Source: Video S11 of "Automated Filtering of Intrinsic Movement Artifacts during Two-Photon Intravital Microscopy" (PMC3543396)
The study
The authors film tissues of living, anaesthetised mice by two-photon microscopy and test an ImageJ macro written to handle image movement caused by breathing, heartbeat and muscular and vascular tone.

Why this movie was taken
It tests one processing option on a brain recording made through a skull window. The mouse is labelled Thy1-eCFP x CX3CR1-eGFP: eCFP (blue/cyan) marks neurons and their processes, eGFP (green) marks microglia, and injected Texas Red-dextran (red) marks blood vessels. Colours can overlap because the dyes are excited together. Left: original data. Right: the same recording after the macro with a Kalman filter, which calculates each frame using previous frames. Excitation 950 nm. The left clock runs from 0 to about 13 min 13 s; the right clock reads 11 min 55 s at the end, and the difference is not explained. Printed scale bars are 15 µm (left) and 100 µm (right) although both panels appear to show the same field, so the scale is unsure.

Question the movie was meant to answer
How do the cells and the image look over time in the original recording, and how does the processed version compare?

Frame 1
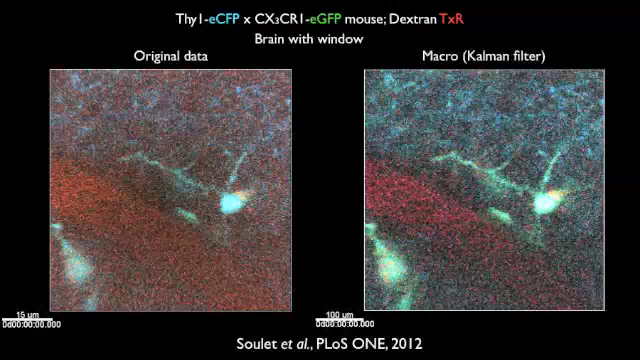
The tissue is living mouse brain beneath a skull window, where neurons, microglia and blood supply lie within micrometres of each other. Texas Red-dextran, a large sugar polymer, normally stays in the plasma, so the broad diagonal band it fills is probably a sizeable vessel. Fine eCFP-bearing specks on one side fit neuronal processes cut in cross-section. CX3CR1-eGFP marks microglia, and in other work also macrophages along brain vessels.

Beside the vessel, a compact, bright cell body sends out one short, straight process, and a longer branched process seems to reach it, running roughly parallel to the vessel. Both carry relatively more eGFP signal than the surrounding neuropil, so microglia or perivascular macrophages are likely, but eCFP and eGFP overlap and a neuron cannot be excluded. A small elongated cell lies along the near vessel margin, and a larger, tapering cell sits on the vessel's far side.

In resting brain, microglial bodies usually stay put while their processes extend and retract over minutes, so this recording could capture such surveillance. Breathing and heartbeat also shift the tissue, and the test is whether filtering removes that movement without smoothing away real cell motion. This frame sets only the starting arrangement; the processed panel shows the same cells with stronger contrast.

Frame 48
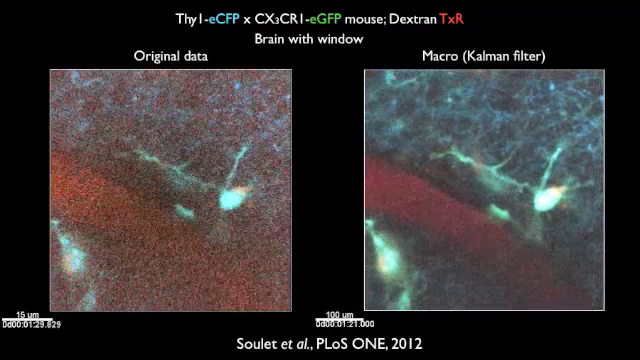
The cells hold their arrangement over this minute and a half. The bright cell beside the vessel keeps its short, straight process, and the longer branched process keeps its main forks. In the original, the cells and the vessel edge shift together in roughly one direction, by only about 2% of the field width for the bright cell, which fits small movement of the tissue better than migration. Microglial tips can remodel within minutes in other work, but any change here is too small to separate from noise.

Filtering across successive frames suppresses noise, so the processed panel now resolves a fine mesh of probable neuronal processes and a sharper vessel edge. This is accumulated signal, not new growth. Texas Red-dextran still fills the band without a visible spreading front, giving no sign of a leak. The branched process also broadens into a diffuse patch midway, possibly the out-of-focus body of a second cell.

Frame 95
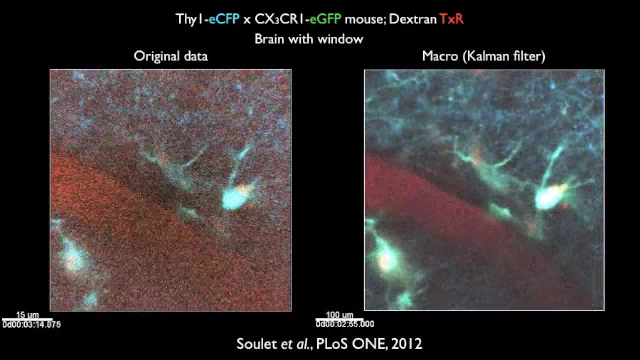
The branched cell beside the vessel seems to change its arms while the neighbouring bright cell body stays put, but the optical section is probably shifting in depth through both. Over about 100 seconds, the branched cell's side branch, a short spur before, comes to show as a curved process pointing away from the vessel. The arm on the far side loses its outward reach and its end turns away from the vessel, and the link toward the bright cell fades. Extension of some processes with withdrawal of others could be microglial surveillance, and that is not excluded.

However, separate structures change with it. A bright speck appears beyond the end of the bright cell's straight process, reddish material appears where the branched cell's upper processes begin and in a patch near the bright cell, and the small cell at the vessel margin becomes dimmer and thinner. A slow focus shift explains all of these together.

The diffuse patch, now broader and the hub of these arms, supports a separate cell body there and weakens my first reading of one process reaching the bright cell. The filtered version keeps the longer branch, so smoothing has not erased this minute-scale change.

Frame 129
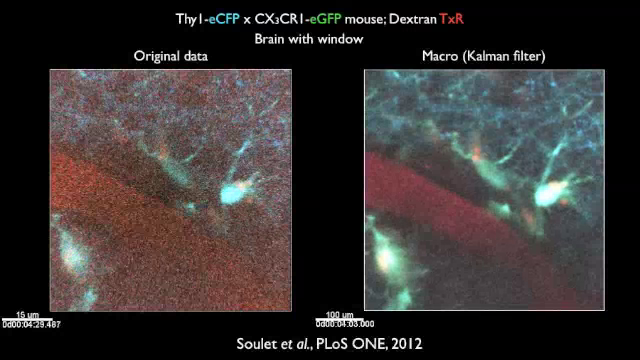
The branched cell by the vessel is probably being viewed at a slightly different depth, more than it is remodelling. Its body sharpens gradually into a compact oval, while the curved side branch shortens and dims where it joins the body. A retracting process would normally withdraw from its tip and stay attached at its base. Elsewhere, the small cell at the vessel margin shrinks to a spot, a second body beyond the vessel enlarges, and different neuronal fibres appear, so slow tissue drift through focus fits better than coordinated cell motion. Some real tip movement may still be mixed in.

The reddish patch strengthens where the cell's upper processes begin, and smaller ones persist beside the bright cell. These could be dextran taken up by phagocytes, autofluorescent granules or a capillary in section. The filtered panel steadies the image but cannot restore a lost focal plane.

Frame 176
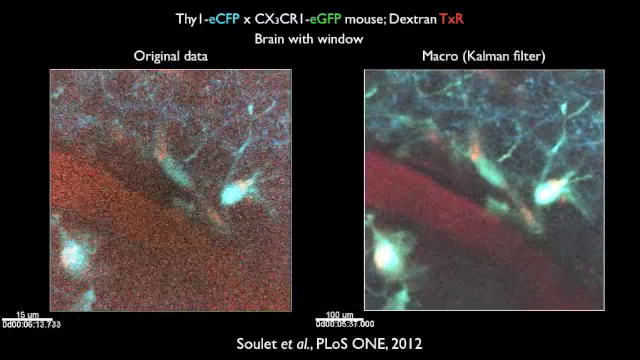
The tissue is probably still drifting slowly through the focal plane, exposing new parts of cells that keep their places relative to each other. The bright cell's straight process now seems to continue through a thin segment to a small triangular swelling, from which a second, fainter arm leads away. Fragments already lay along that path and brightened where they were, so this is more likely a process coming into focus than a growing tip. The swelling is probably a branch point, though a varicosity or another cell's process remains possible.

Beside the vessel, the oval body becomes a crisp rod as its wavy upper processes fade, while the curved side branch persists as a thin fibre with no visible attachment. Near the body that fibre carries the eGFP-rich signal of the branched cell more than the bluer balance of neuropil, so it is probably still the cell's process with its base out of section; a neighbouring neurite is possible. Reddish material now marks both ends of the rod's line, fitting a small vessel or perivascular phagocytes carrying dextran, though autofluorescence remains possible.

Beyond the vessel, the tapering body rounds up, perhaps by sectioning. The filtered panel shows faint connections more clearly, but blended earlier frames may contribute to them.

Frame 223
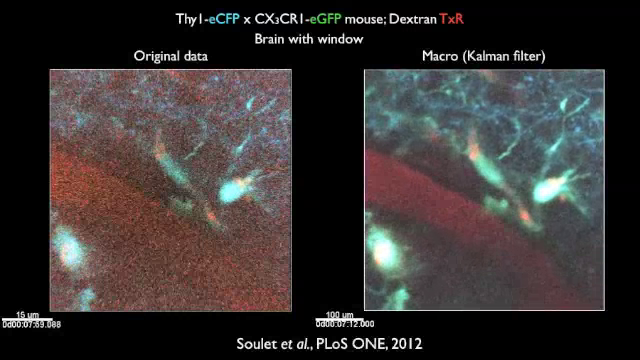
The cells beside the vessel now largely hold their form, so the tissue drift through focus has probably slowed. The rod-shaped body and the detached curved fibre persist with little change, and the bright cell keeps its place and its side processes. The triangular swelling beyond it opens into two arms around a small gap early in this interval, making a branch point likelier still; both arms stay where they first appeared, so focus explains this better than growth.

Beyond the vessel, the rounded cell loses the faint skirt facing the vessel, while its narrow taper is replaced by a broad shoulder. The centre of its body seems to shift slightly more than its neighbours do, but mainly because this shoulder fills in. Process movement is possible, but residual tilt or drift in depth would also do this.

At the rod's far end, the reddish material condenses early into a compact spot and then stays put. Because it looks brighter than the dextran-filled vessel and overlaps cell signal, granules inside a phagocyte, either dextran taken up or autofluorescent, now seem likelier than a small vessel. In other work, CX3CR1-GFP microglia of young mice already hold autofluorescent lysosomal granules (PMC8973892). Texas Red-dextran contrast across the vessel edge stays nearly constant in the original, and no local leak front appears.

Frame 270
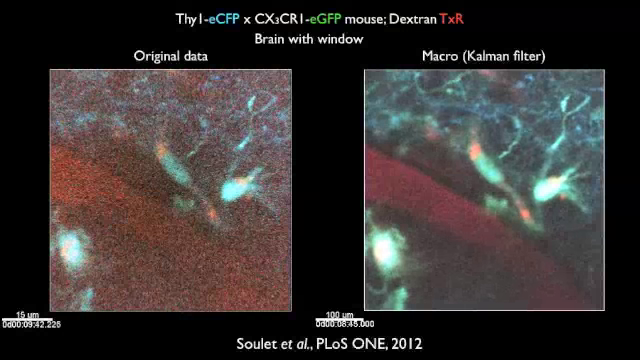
The tissue is probably still creeping through the focal plane, because separate cells and fibres reveal new detail while none migrates. The drift is slow: the rod-shaped cell, the bright cell with its side processes, and the two-armed fork beyond it are nearly unchanged. The clearest gain is in the neuropil, where the far end of the curved fibre brightens into a small bead.

Beyond the vessel, the rounded cell first tapers toward the vessel again, then in the second half of the interval gains a loose, looping fringe on that side, which it still has now. Microglia and macrophages can ruffle or extend short processes within minutes, but a shifting optical section explains this equally well.

The rod-shaped cell keeps its place, with reddish material still at its end and farther along its line, consistent with stationary granules in phagocytes. A faint strand joins the rod to the far spot. Texas Red-dextran stays within the vessel, and the adjoining dark strip shows no advancing leak. The vessel's two edges have moved together with the cells since the start, so it has been carried along without widening. Filtering clarifies the fringe and fork, both also discernible in the original.

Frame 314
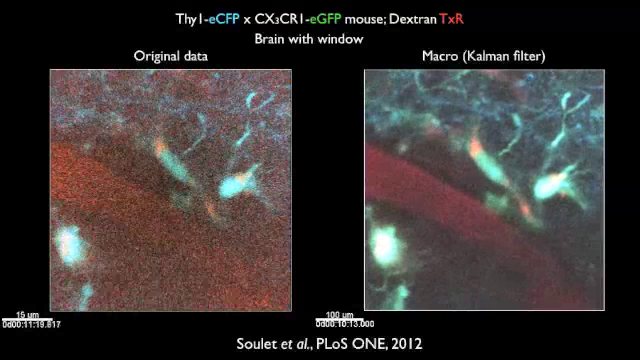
The cells remain anchored beside the vessel while the optical section probably keeps creeping through them. The curved fibre near the rod-shaped cell looks more continuous, and the fork beyond the bright cell keeps both arms with little change. The bright cell keeps its body and main processes, and the lower of its fine side processes becomes slightly clearer.

Beyond the vessel, the rounded cell's loose fringe thins and its outline becomes more compact, so the fringe does not last; ruffling remains possible but unproven.

The reddish spot farthest along the rod's line dims and spreads into a short streak without travelling, while the reddish patch at the rod's other end brightens. Opposite changes at two fixed places fit granules lying at different depths in a moving section better than dextran arriving or clearing. Texas Red-dextran still fills the vessel with no leak front, and the vessel has crept with its neighbouring cells, the bright cell by about 6% of the field width since the start. The filtered panel drifts with the original, so filtering has not corrected this sideways movement.

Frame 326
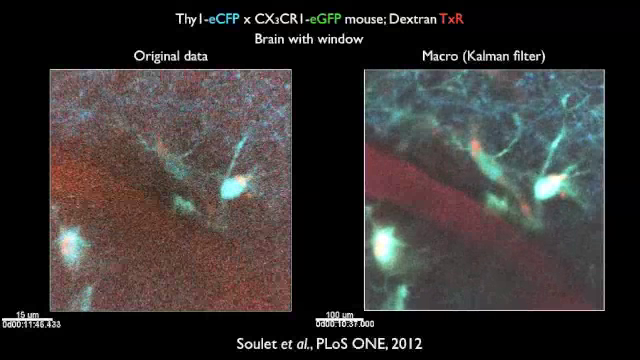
The tissue has probably shifted in depth within about ten seconds, returning the optical section toward the level seen about two to four minutes into the recording. In the original, the rod-shaped cell breaks up into a dim, irregular body with wavy upper processes, while the small vessel-margin cell brightens in place. The bright cell's straight process is again continuous with its body as the distant fork fades, and the reddish granules dim together. Separate cells changing at once, back toward earlier shapes, strongly supports movement through focus over process growth or retraction. The slow sideways drift is not undone, so the section has moved mainly in depth. A change in muscle or vascular tone could cause such a lasting step, but neither is recorded here and the vessel keeps its width.

Beyond the vessel, the rounded cell dims and shows a small spur on its edge, so its changing outline is probably also a focus effect. Texas Red-dextran shows no leak front.

The filtered panel lags: it retains the rod, granules and traces of the fork alongside the newly visible straight process, so it blends two depths and should not be read as one instant of cell shape.

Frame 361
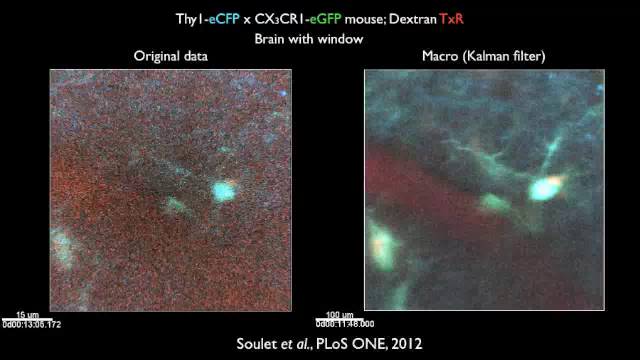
The tissue first settles near its early depth, then probably moves sharply again in the last few seconds. For about a minute, the branched cell beside the vessel shows its wavy processes, forked side branch and thin arm toward the bright cell, all held with little change. Their return within seconds means the arm that faded around three minutes most likely just left focus.

Then, in the original, between one shown scan and the next, the cells on both sides of the vessel shift together in one direction, by about 4% of the field width, and dim. The branched cell nearly vanishes, the bright cell is reduced to a rounded body with its straight process almost gone, and neuropil fibres fade. Coordinated displacement with loss of detail fits whole-tissue movement, perhaps from breathing, muscle tone or vascular tone, rather than retraction or injury. Texas Red-dextran contrast weakens, without a leak front.

The filtered panel still shows the branched cell and straight process, but blurred, so it carries earlier structure forward. The recording therefore offers no secure evidence of microglial remodelling.

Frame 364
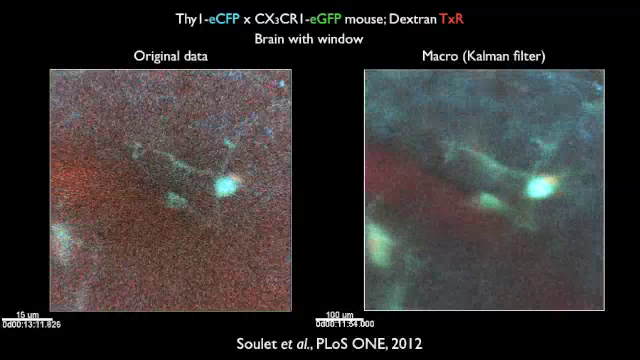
The tissue is probably moving back and forth through the focal plane within seconds. In the original, the branched cell beside the vessel regains a thin arm reaching the bright cell, fades again as neighbouring cells shift together, then reappears with that arm. A process could hardly withdraw and regrow along the same path so quickly, so the cell most likely stays intact. Breathing or a change in muscle or vascular tone could drive it, but frames about one to three seconds apart cannot identify the rhythm.

The bright cell's straight process returns only as a faint stalk with a brighter spot at its far end, and the branched cell's broad body does not return. The cells also stay displaced sideways by about 3% of the field width, so the tissue has not gone back to its position before the jump, and the section matches no earlier level well. Texas Red-dextran shows no leak front.

The filtered panel does not flicker; its branched cell thickens and its straight process blurs as successive positions blend. Filtering thus steadies the view but sacrifices second-by-second process shape.

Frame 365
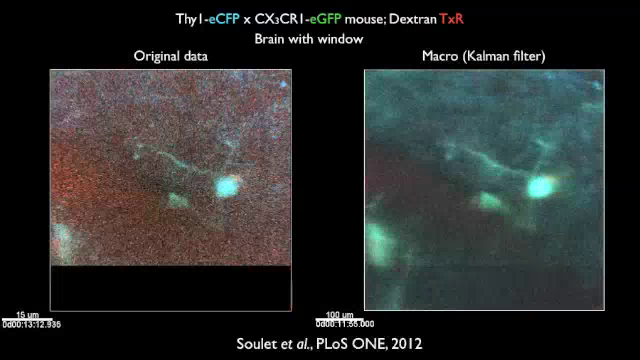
The tissue probably shifts slightly in depth once more as the recording ends, and its cells appear intact. In about one second, the branched cell's wavy arm sharpens into a thin, nearly continuous line toward the bright cell, with a hooked far end, while the bright cell body stays put. The spot at the end of that cell's straight process softens toward a faint fork. Such quick, differing changes fit a moving optical section better than process growth.

Texas Red-dextran still fills the vessel in the original. In the filtered panel its contrast drops by about half but remains faintly visible, and the red channel falls across the whole panel at once, outside the vessel too. This is therefore probably a processing or display effect, not emptying of the vessel or clearance of the dye. The blank strip in the original most likely marks an unfinished final scan. The filtered panel still shows tissue there, direct evidence that it carries earlier frames forward.

Overall, the cells stay anchored without a visible dextran leak front. Filtering clarifies persistent structure, but real microglial surveillance cannot be separated from focus changes here.

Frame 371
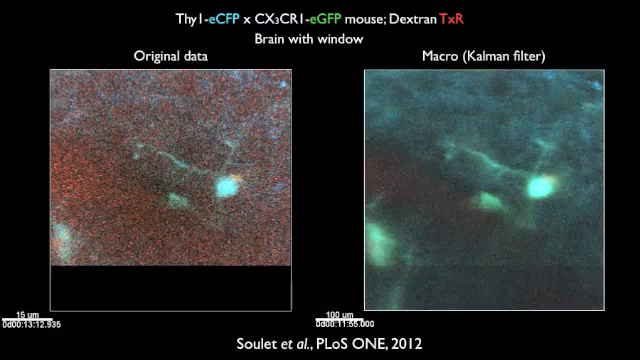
No further biology is recorded here: both clocks stand still, so this is the last scan held on screen. The branched cell's arm, the bright cell body and the rounded cell beyond the vessel keep the same shapes and positions. Slight differences in grain probably come from video encoding, so they say nothing about process movement, dye leakage or cell health.

Texas Red-dextran remains faintly visible along the vessel in the filtered panel, while the original still shows it clearly. The filtered tissue is also dimmer, by about 15%, exactly where the original scan is blank, as expected if the filter mixes an empty strip with remembered earlier frames.

The conclusion stands: the cells stay anchored and no leak front is seen, but microglial surveillance cannot be separated from focus changes.

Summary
In this living brain, CX3CR1-eGFP-marked microglia or perivascular macrophages probably sit beside a vessel filled with Texas Red-dextran, next to eCFP-marked neuronal processes. Resting microglia usually keep their bodies still while moving their processes, but tissue movement dominates here. From 0 to about 4:29, the branched cell beside the vessel seems to exchange its wavy arms for an oval body, which reads as a rod by 6:14, when reddish material marks both ends of its line. By about 7:10 the bright cell's straight process appears to lead to a two-armed fork. Cells and vessel also creep sideways together, by about 6% of the field width, and the vessel keeps its width. These changes probably reflect slow drift, because by 11:46 shapes from about two to four minutes return within about ten seconds. Near 13:05 the cells jump together by about 4% of the field width and fade, and the thin arm comes and goes until 13:12. Dextran shows no leak front. At matched depth near 12:30 its contrast is about a sixth lower than near 2:40, which bleaching, clearance or altered optics could explain. Normal surveillance could be hidden within this movement.

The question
The movie answers partly. In the original, cells persist but appear to change shape as the optical section moves, slowly until about 11:38, then abruptly near 11:46 and 13:05. The filtered version shows neuronal fibres, fine processes and the vessel edge far more clearly at 4:29 and 9:42. It removes neither the depth drift nor the sideways drift: both panels show the same altered shapes and the same creeping vessel edge. When movement is fast, it blends past and present: at 13:05 it keeps arms nearly absent from the original, and at 13:12 it fills the unscanned strip, though about 15% dimmer. Filtering therefore suits stable structure better than rapid process motion. Sideways drift can be measured here, but without a depth stack the true cell shapes cannot be checked.

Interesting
First, reddish material sits at both ends of the rod's line beside the vessel (9:42) and near the bright cell. It is brighter than the vessel and stays put, so granules are likelier than plasma. In other work, microglia of young CX3CR1-GFP mice hold autofluorescent lysosomal granules (PMC8973892), and brain-border macrophages rapidly take up dextran in isolated-cell tests (PMC12713129). I am confident of its presence, less so of its identity; a small vessel is not excluded. Spectral imaging before and after dextran, with CD206 and lysosomal staining, would test this.

Second, a dark strip separates the vessel's dextran from the fibre-rich tissue, and the rod-shaped cell lies along it (4:29, 9:42). It may be vessel wall or perivascular space, though optical shadowing is possible; confidence is low to moderate. In other work, such spaces accompanied every pial artery but only some veins (PMC11291892), so the vessel's type matters. Depth stacks with smooth-muscle, laminin and aquaporin-4 labels would distinguish these.

Third, early cell shapes return abruptly near 11:46 while the sideways drift remains, suggesting a step mainly in depth. I am fairly confident of the depth shift, but unsure of its cause; the vessel does not visibly widen. Fast volumetric imaging alongside breathing, heartbeat, muscle and vessel-diameter recordings could identify it, and would also reveal true microglial movement.

